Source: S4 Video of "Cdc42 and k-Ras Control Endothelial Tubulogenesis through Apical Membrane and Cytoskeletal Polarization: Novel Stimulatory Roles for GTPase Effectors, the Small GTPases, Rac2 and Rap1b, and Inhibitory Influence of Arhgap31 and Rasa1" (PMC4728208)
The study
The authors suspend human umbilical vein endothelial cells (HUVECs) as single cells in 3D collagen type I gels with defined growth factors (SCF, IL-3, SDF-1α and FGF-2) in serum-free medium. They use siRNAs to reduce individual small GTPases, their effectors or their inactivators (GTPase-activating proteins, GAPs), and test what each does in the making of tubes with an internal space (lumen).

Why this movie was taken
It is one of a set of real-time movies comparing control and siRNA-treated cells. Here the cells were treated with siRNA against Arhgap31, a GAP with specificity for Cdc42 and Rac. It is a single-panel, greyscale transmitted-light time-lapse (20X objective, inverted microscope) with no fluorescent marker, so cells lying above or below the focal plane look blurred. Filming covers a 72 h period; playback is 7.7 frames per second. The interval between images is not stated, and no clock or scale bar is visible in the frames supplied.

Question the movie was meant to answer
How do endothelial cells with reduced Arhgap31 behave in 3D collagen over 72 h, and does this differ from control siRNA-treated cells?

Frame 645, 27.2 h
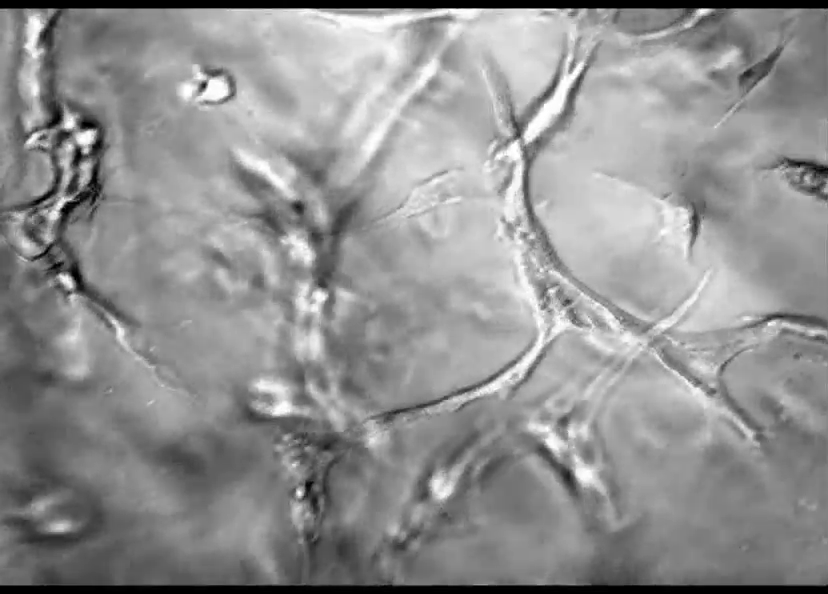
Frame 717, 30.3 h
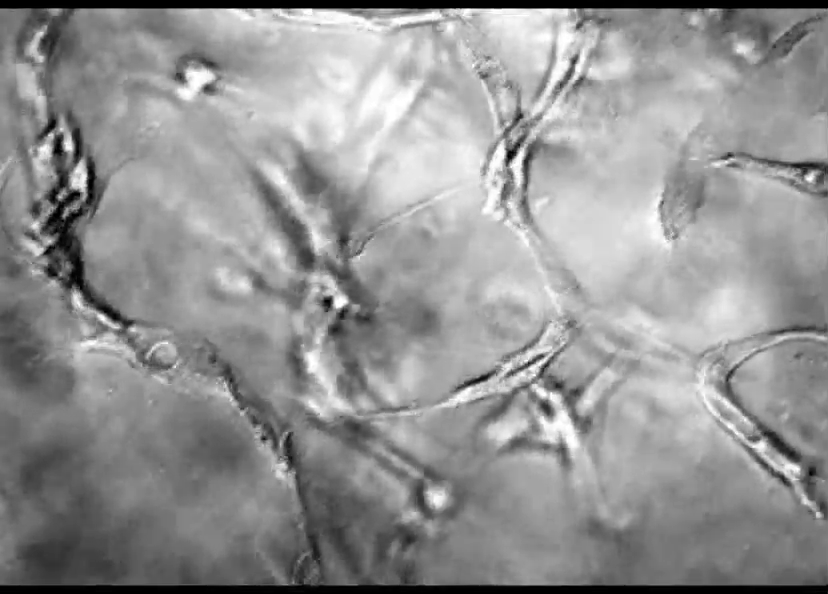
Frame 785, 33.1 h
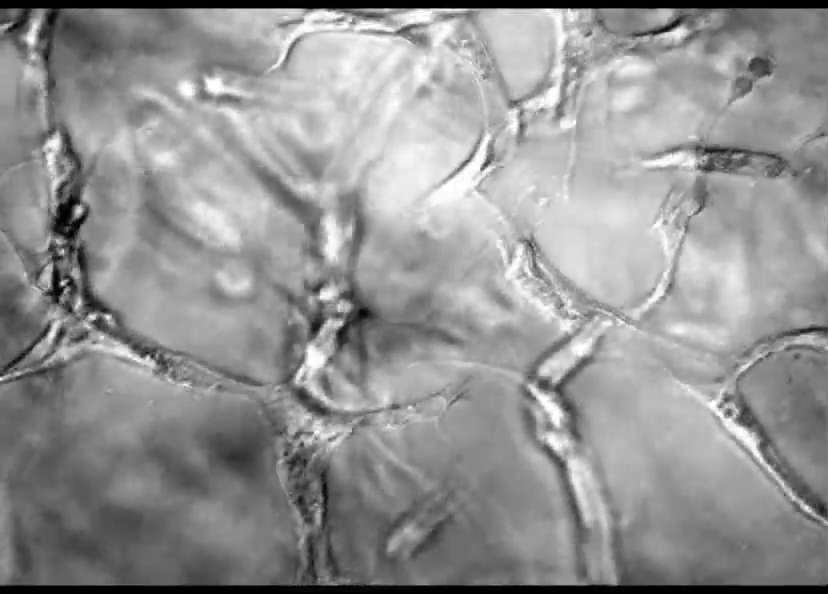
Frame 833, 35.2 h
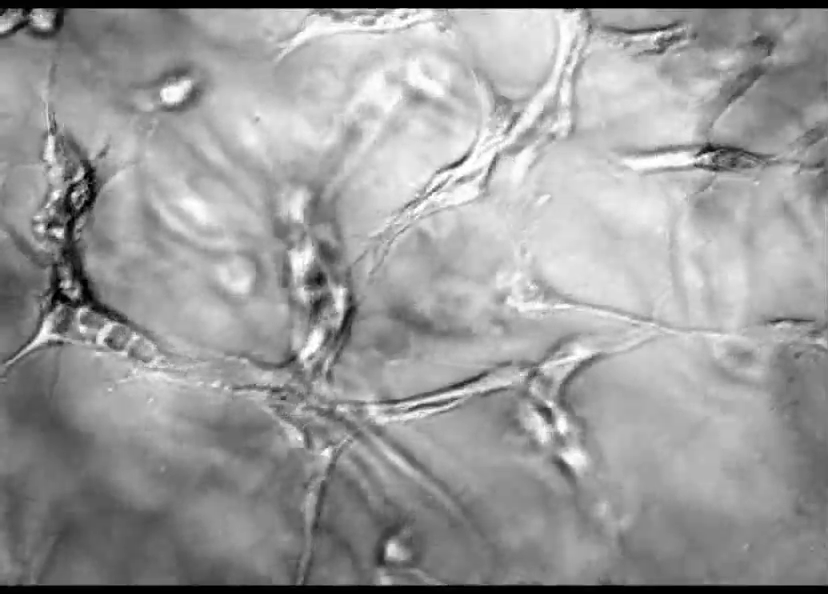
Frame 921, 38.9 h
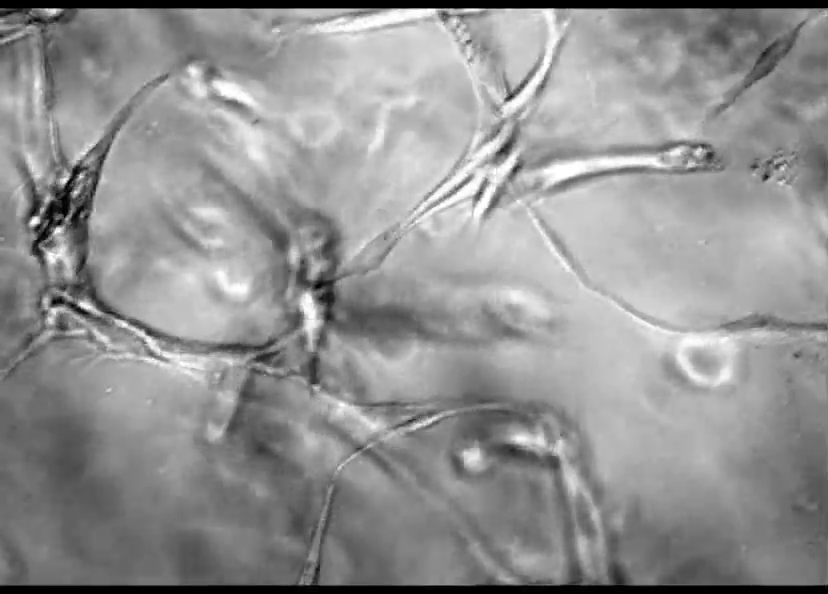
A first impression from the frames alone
A row of vacuole-like compartments merges into longer ovals, then the joined space is lost within about an hour. Seen: by 34.9-35.2 h the strand holds a row of clear, partition-separated compartments. The earlier notes record a partition fading at about 35.2 h, one oval lengthening about 1.7-fold, and all ovals gone by about 36.0 h. Known: Cdc42 and Rac are needed for vacuole fusion and lumen assembly in such gels. Inference: joining the compartments and keeping the joined space open may be separate steps, and only the second may need GTP hydrolysis, which a GAP would speed. Alternatives are a small focus shift through a fixed set of vacuoles, or ordinary vacuole turnover that controls also show.

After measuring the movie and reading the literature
Vacuole-like compartments briefly join, then vanish, once
In one strand of blood-vessel cells, two of three clear compartments seem to become one longer compartment for about half an hour and then drop out of view, but this is a single event in a moving strand, and nothing measured links it to the missing GAP.

What could not be tested comes first. There is no membrane or fluid marker, no z-stack, and no usable event count: three automatic detectors failed on the example that the eye sees plainly. Fusion, closure and any role of the GAP are therefore inferences from one event in one strand.

In these gels endothelial cells form pinocytic vacuoles that fuse and contribute to a lumen. At 35.1 h three clear ovals lie in a row in the strand. In the next camera image the outer walls of the two distal ovals are still about 59 px apart, but the partition is weaker; in the next two or so images a single space of 46-52 px replaces ovals of 28-31 px; by 35.9 h no oval is left. The described lengthening and the loss within an hour are seen. Blending does not explain the transitional image.

Several measurements go against a simple merge-and-collapse. Images come about every 10 min (inferred), so the join rests on one image. A larger oval preceded the row. Internal peaks return at 844-847, as if the space divided again. By eye the joined oval is only about 35 px. The distal wall retreats about 26 px toward the cluster as a smooth portion moves in, so the loss may be retraction or rotation. Image detail falls somewhat at 838-841, although an out-of-focus cell changes little. A nucleus or a gap between cells is not excluded for the largest ovals.

Nothing supports the GAP reading. In 1 of 2 control movies (S14) a cross-walled group of compartments in a strand is unrecognisable after about 1.4 h, though elongated spaces remain beside it and may be intercellular. In the knockdown movie ring-like compartments recur or persist at the hub in samples from 14.7 to about 20 h, and in S6 (Arhgap29) an oval compartment is visible in samples over several hours. These were neither counted nor blinded. The exact sequence was seen in none of four other movies, but only parts were inspected closely.

The paper describes vacuole formation in controls too and reports more vessel area after Arhgap31 knockdown (Fig 4); it describes collapse for other knockdowns. The nearest paper opened, PMC7307772, already shows labelled vacuoles fusing in real time and separates vacuole formation from later fusion and expansion; PMC5598984 separates tube maintenance from assembly. What remains new is one unlabelled instance.

I conclude: probably (0.60) ordinary vacuole rearrangement including a fusion, with movement as the main rival (0.20). Faster z-stacks with a fluid dye and blinded lifetimes in control, knockdown and rescue gels would decide.

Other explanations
1. Movement, about 0.20: the vacuolated part retracts or rotates out of plane and overlap mimics merging. For: 26 px wall retreat, smooth portion entering, 10 min sampling. Against: matched total length at 832 and 835.
2. Large oval is a nucleus or a gap between cells, about 0.10: size is nucleus-like relative to rounded cells of about 40 px (by eye). Against: the row of three at 832. Not excluded without a marker.
3. Small focus shift through fixed vacuoles, about 0.05. For: fall in whole-frame and strand detail. Against: the single space is already present at 838, before the main fall; out-of-focus cell little changed; ovals also change position.
4. Separate GAP-dependent maintenance step (reader's idea), about 0.03. For: Arhgap31 is a Cdc42/Rac GAP. Against: approximate parallel in a control; recurring compartments in the same knockdown movie; more vessel area after knockdown (Fig 4).
5. Video blending, about 0.02: residuals argue against.

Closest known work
Nearest: PMC7307772 (opened, passages): real-time movies of labelled vacuoles fusing to form the luminal membrane; an MT1-MMP inhibitor leaves vacuoles but blocks lumen expansion, so formation and later fusion/expansion are already separated. Differs: not Arhgap31, and I saw no loss of a joined vacuole in those passages. What is left as new here: only one unlabelled instance of joining followed by disappearance within about an hour, of unproven cause.
PMC4728208 (opened, source): same gels and knockdown, vacuole fusion as lumen route; no per-event timing found.
PMC5598984 (opened, passages): vacuole-to-vacuole fusion makes the apical membrane; Src blockade after tubes exist causes collapse, so maintenance is already treated as separate from assembly.
PMC4895392 (opened, passages): CdGAP/ARHGAP31 depletion in HUVECs halves VEGF-driven sprouting in collagen; no vacuole data in the passages; direction opposite to the source paper's tube result.
PMC9944300 (abstract only): dynamic giant vacuoles in Schlemm's canal endothelium; different setting.

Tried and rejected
Enclosed-rim segmentation, ring-template matching (near-zero to low counts in S4, S1 and S14, discarded) and a polar rim detector (about 300 hits per frame) all failed the visible positive control, so none of their counts is used. Fixed-line kymograph was blurred by strand movement. Vertical strand-thickness trace was unstable, so collapse of strand width is not measured. Comparison with other movies was by eye, unblinded and on selected windows. Withdrawn from my first draft: that S1 and S2 show long-lived compartments (their dark bodies at sparse sampling, checks, may be debris or cells); that the S14 spaces are 'gone' (elongated spaces remain beside them); that hub compartments persist individually; that the length match is exact.

